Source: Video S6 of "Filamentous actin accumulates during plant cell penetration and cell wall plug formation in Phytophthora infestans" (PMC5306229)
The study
The authors film filamentous actin in living P. infestans, the oomycete that causes potato and tomato late blight, in germ tubes, in appressoria (infection structures) and during plant cell infection.

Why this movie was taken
It follows P. infestans at host cells. Zoospores were added to cultured tomato MsK8 suspension cells in a gas-permeable bio-foil slide. The pathogen expresses Lifeact-eGFP (shown in grey), which binds filamentous actin in cables and in dot-like plaques; some unbound signal faintly shows cytoplasm and nucleus. The plant cells carry no eGFP but can autofluoresce. Single panel, spinning disk confocal, maximum projections of Z-stacks (0.5 µm steps), one per 60 s, clock 0 to 19 min. Scale bar 10 µm. Being far from the coverslip makes such images less sharp.

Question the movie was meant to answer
How is filamentous actin organised in the pathogen while it penetrates a plant cell, and does this change over time?

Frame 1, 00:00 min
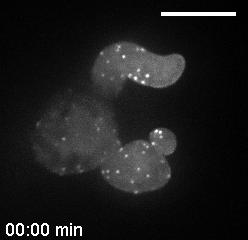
Phytophthora infestans infects by shedding swimming zoospores that settle, round up into walled cysts and push out a germ tube, whose tip can swell into an appressorium and breach the host wall using turgor and secreted enzymes. Lifeact-eGFP reports the pathogen's filamentous actin during this step. In hyphae of this species, actin forms cables, thought to guide transport, and cortical plaques, which can be long-lived. The experiment asks whether this organisation is rebuilt where the pathogen enters the tomato cell, which is unlabelled, so its wall and the contact site must be inferred.

At the start, actin is mostly in scattered plaques, with no distinct cables or broad accumulation resolved. The large, dim, rounded body, about 11 µm across, is probably a cyst lying out of focus; the curved outgrowth above it seems to continue from it and is probably its germ tube. That outgrowth's rounded end holds diffuse reporter but almost no plaques, while bright plaques cluster behind it on the inner bend. A plaque-poor apex fits a growing tip, but one frame cannot show growth. The neighbouring oval body carries dispersed plaques and adjoins a small, plaque-bearing sphere, possibly a young outgrowth or infection structure. Penetration is not yet demonstrable.

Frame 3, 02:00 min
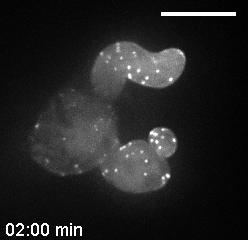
The curved outgrowth is growing to one side at its far end and assembling new actin there. Its upper flank bulges outward by about 0.8 µm in two steady steps while the extreme end hardly advances, so expansion is local and the lobe is bending away from the cyst. A thin cortical rim of Lifeact-eGFP appears on this expanding end by 01:00 and narrows to a bright patch at its corner by 02:00. Actin may be steering secretion or supporting soft new wall there, though the host contact remains unseen.

The plaque-poor apex I described was not lasting: two plaques appear in that lobe by 01:00 and stay nearly in place to 02:00, which suggests cortical anchoring. The small sphere changes most, from about four plaques to roughly ten, first on one side and then across it, with little enlargement. This probably reflects new assembly, although plaques entering the imaged depth could contribute. Penetration is still not shown.

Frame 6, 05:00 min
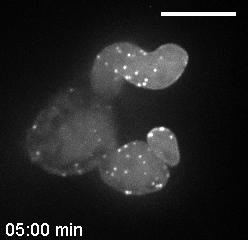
The small sphere has started to elongate, and its actin is becoming polarised. Its side facing away from the plaque cluster extends steadily along the oval body, adding about 1.4 µm over three minutes, while its roughly ten plaques dwindle to three or four large ones, mostly on the opposite cap, by 04:00. The extending side is almost plaque-free, so plaques do not mark the growth site here; they may instead stabilise the older cortex. Fusion, disassembly or movement out of the imaged depth could each explain the lower count.

The curved outgrowth keeps remodelling its end, and actin there is short-lived. The rim spreads again along the end at 03:00, then fades by 04:00, leaving only weak cortical signal. Bulging of the upper flank slows with it, from about 0.4 µm per minute while the rim was present to about 0.1 µm per minute by 05:00, and the end advances slightly. That timing fits actin transiently guiding local expansion but does not prove it. One plaque near the end persists until 04:00 and is gone by 05:00, so anchoring there is temporary. Host entry remains unshown.

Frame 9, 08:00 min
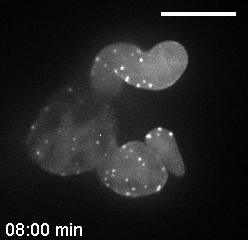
The small outgrowth is now growing as a polarised tube, apparently by tip extension. It lengthens about 1.4 µm in three minutes, the same 0.5 µm per minute as before, and tapers as it passes the oval body's flank. The tip carries no plaques, while the opposite cap keeps two large ones throughout and a third in most frames. One or two plaques flash along its middle at 06:00 to 07:00 and are gone by 08:00. This strengthens the view that plaques mark older cortex, perhaps as anchors, while the tip probably grows by wall softening and vesicle delivery. The narrowing could be a penetration peg, but the host wall is invisible, so entry is still unproven.

The curved outgrowth's lobe goes on swelling slowly at its upper flank, by about 0.4 µm, without a bright actin rim, so slow expansion continues without the accumulation that accompanied the fast phase. Two bright plaques on that flank at 06:00 have left it by 08:00, whereas those on the inner bend persist. Its plaque-poor end is therefore a recurring state rather than a passing one.

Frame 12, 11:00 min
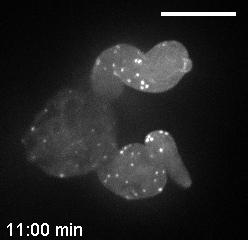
The curved outgrowth has switched from broad swelling to a focused breakout, the best candidate so far for penetration. At 10:00 filamentous actin gathers as a short band just inside the lobe's end. By 11:00 a bud about 2 µm wide and roughly 0.5 µm long projects there, with the brightest Lifeact-eGFP across its base. Because actin builds up before the bud appears, it probably marks the site and focuses wall-softening secretion, or braces the cortex while turgor pushes outward. This makes the lobe a likely appressorium and the bud a possible penetration peg, though the host wall is unseen and a new hyphal branch is possible.

Plaques behind the lobe rearrange into a band across its neck by 10:00, largely in place at 11:00, while the lobe stays nearly plaque-free. Actin at the bud is thus a distinct, local assembly.

The tapered outgrowth keeps extending at a similar pace behind a plaque-free tip, without comparable actin, which weakens my suggestion that its narrowing was a peg.

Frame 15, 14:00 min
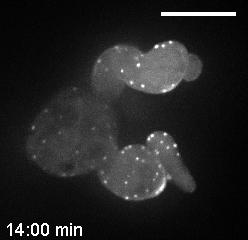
The bud has broken out and is swelling into a rounded, plaque-free bulb, while the actin that preceded it has gone. The bright Lifeact-eGFP at its base is lost by 12:00, during the fastest advance, about 0.7 µm in one minute. Advance then slows to roughly 0.3 µm per minute, yet the bulb keeps widening, from 2 to 3.7 µm. In a single filmed entry of this species into potato, an actin aster at the contact point likewise faded after penetration, probably as stress was relieved (PMC9187236). A bulb fits an early infection vesicle inside the host. Its junction looks broad, but the lobe's rim runs faintly across the base at 13:00 and 14:00, so a narrower opening may be hidden; a new hyphal tip remains possible.

The lobe behind gains plaques on both flanks as the neck band thins out, and at 14:00 its lower flank carries an elongated actin crescent. The oval body forms a larger crescent in that same frame, facing the tube; whether either precedes an outgrowth is unknown.

The tapered tube slows sharply from 12:00, gaining only about 0.5 µm. Plaques spread down its upper part by 14:00, after the slowing, so they fit cortex where growth is ending.

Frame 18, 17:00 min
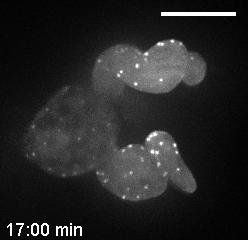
The bulb is still expanding, but increasingly by rounding up rather than advancing: it widens from 3.7 to about 4.5 µm while its front moves only about 0.5 µm, with no strong actin accumulation. The lobe's rim still crosses its base most clearly at 15:00, which suggests a persisting constriction. One plaque now sits near its base, perhaps as wall there matures. A vesicle inside the host remains unproven.

The tapered tube has almost stopped, gaining about 0.2 µm, and its tip blunts. A plaque near the tip at 16:00 is gone by 17:00, so the bare apex fails as growth stalls. At the opposite cap, plaques gather into a dense arc by 17:00, possibly reorienting polarity, though no outgrowth follows yet.

Both actin crescents were brief. The lobe's is gone by 15:00, and the oval body's fades by 15:00 and is gone by 16:00, leaving a bulge of only about 0.2 µm that had already appeared with it. Such crescents may brace a stressed patch of cortex or mark expansion that does not commit to an outgrowth.

The lobe's lower flank is left with few plaques but does not expand, so plaque-poor cortex is not necessarily growing cortex.

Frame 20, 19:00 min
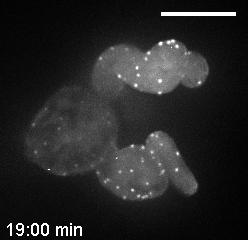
The bulb is still enlarging slowly and is starting to assemble cortical actin of its own. Its front advances about 0.3 µm and it widens to about 4.8 µm; at 19:00 a bright plaque sits near its far end and a thin Lifeact-eGFP rim lines its front. The plaque near its base is lost in the same minute. Actin may now be stabilising newly made wall or priming another growth site, but one frame cannot separate these.

The lobe behind gains a plaque on its lower flank by 18:00 that stays put, again without expansion. The tapered tube gains only about 0.2 µm, and its opposite cap loses the dense plaque arc to two weak spots without growing, so my suggestion of reorienting polarity is unsupported. Plaques line up along the oval body's far margin, also without an outgrowth.

Over the movie, the clearest growth-linked actin is the brief band before the bulb's breakout; whether that breakout was host entry remains unproven.

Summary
Phytophthora infestans invades by localised outgrowth: turgor stretches wall that is softened and rebuilt by secretion, and actin may guide that delivery and support the cortex. The curved outgrowth, probably a germ tube, first swelled at its end into a lobe, fastest while a transient actin rim was present (01:00–03:00), then slowly without it. At 10:00 filamentous actin gathered as a short band at the lobe's end, and by 11:00 a bud about 2 µm wide projected there. The band was gone by 12:00, as the bud advanced fastest. The bud then became a bulb about 4.8 µm wide by 19:00, mostly plaque-free until a plaque sat near its base (17:00–18:00) and a distal plaque and thin rim appeared (19:00).

A neighbouring sphere became a tube, extending at about 0.5 µm per minute from 02:00 to 11:00 behind a mostly plaque-free tip, slowing sharply from 12:00 and nearly stopping by 14:00. Plaques concentrated on its older cap and spread along its flanks from 14:00. The large dim body, probably a cyst, changed little. Plaques came and went throughout, and no distinct cables were resolved.

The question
The movie answers this partly. It clearly shows that actin changes over time: mostly scattered cortical plaques (00:00), a local band before and during a focused breakout (10:00–11:00), loss of that band while the bulb expands (12:00–14:00), then new plaques and a thin rim in the bulb (19:00). Actin accumulation is therefore brief and early, and is not kept up during enlargement. By contrast, in the study's movie of a new outgrowth on an appressorium, Lifeact-eGFP stays concentrated at the tip, though fluctuating, as it extends for 11 min. That movie also resolves cables clearly, so their absence here may partly reflect the poorer imaging.

The sequence resembles a single filmed entry into potato, where an actin aster formed at the contact point, peaked about 1 min after penetration and then faded (PMC9187236). The movie itself does not show that the breakout is penetration. The host wall is unlabelled, no contact or crossing can be seen, and there is only one such event. The order of events suggests a role for actin but cannot show that actin is required.

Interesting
First, the junction between lobe and bulb looks wide, about 2 µm at 11:00 and nearly 4 µm at 19:00, which alone would suggest a branch or renewed tip outside the host. Yet the lobe's rim remains visible across the bulb's base at 13:00–15:00, and the cytoplasmic signal drops by about a third where the bulb begins. A narrower opening may therefore be hidden by the projection, as expected of a vesicle behind a host wall. Low to moderate confidence, because overlap in depth would look similar. A plant-wall stain with full 3D stacks would test it.

Second, actin crescents appeared at 14:00 in two places at once, on the oval body and on the lobe's lower flank. The lobe's was gone by 15:00 and the oval body's by 16:00, with at most about 0.2 µm of bulging there and no outgrowth. They could be aborted growth sites, local wall reinforcement or a response to a shared mechanical disturbance. Low confidence, from one frame. Faster imaging with wall and vesicle markers would distinguish these.

Third, the tube slowed before plaques spread down it. Plaques may therefore accumulate where growth is ending rather than stop it, and may stabilise maturing wall. Moderately sure of the order, unsure of the cause. Acute latrunculin treatment, and tracking many tubes through stalling and regrowth, would help.

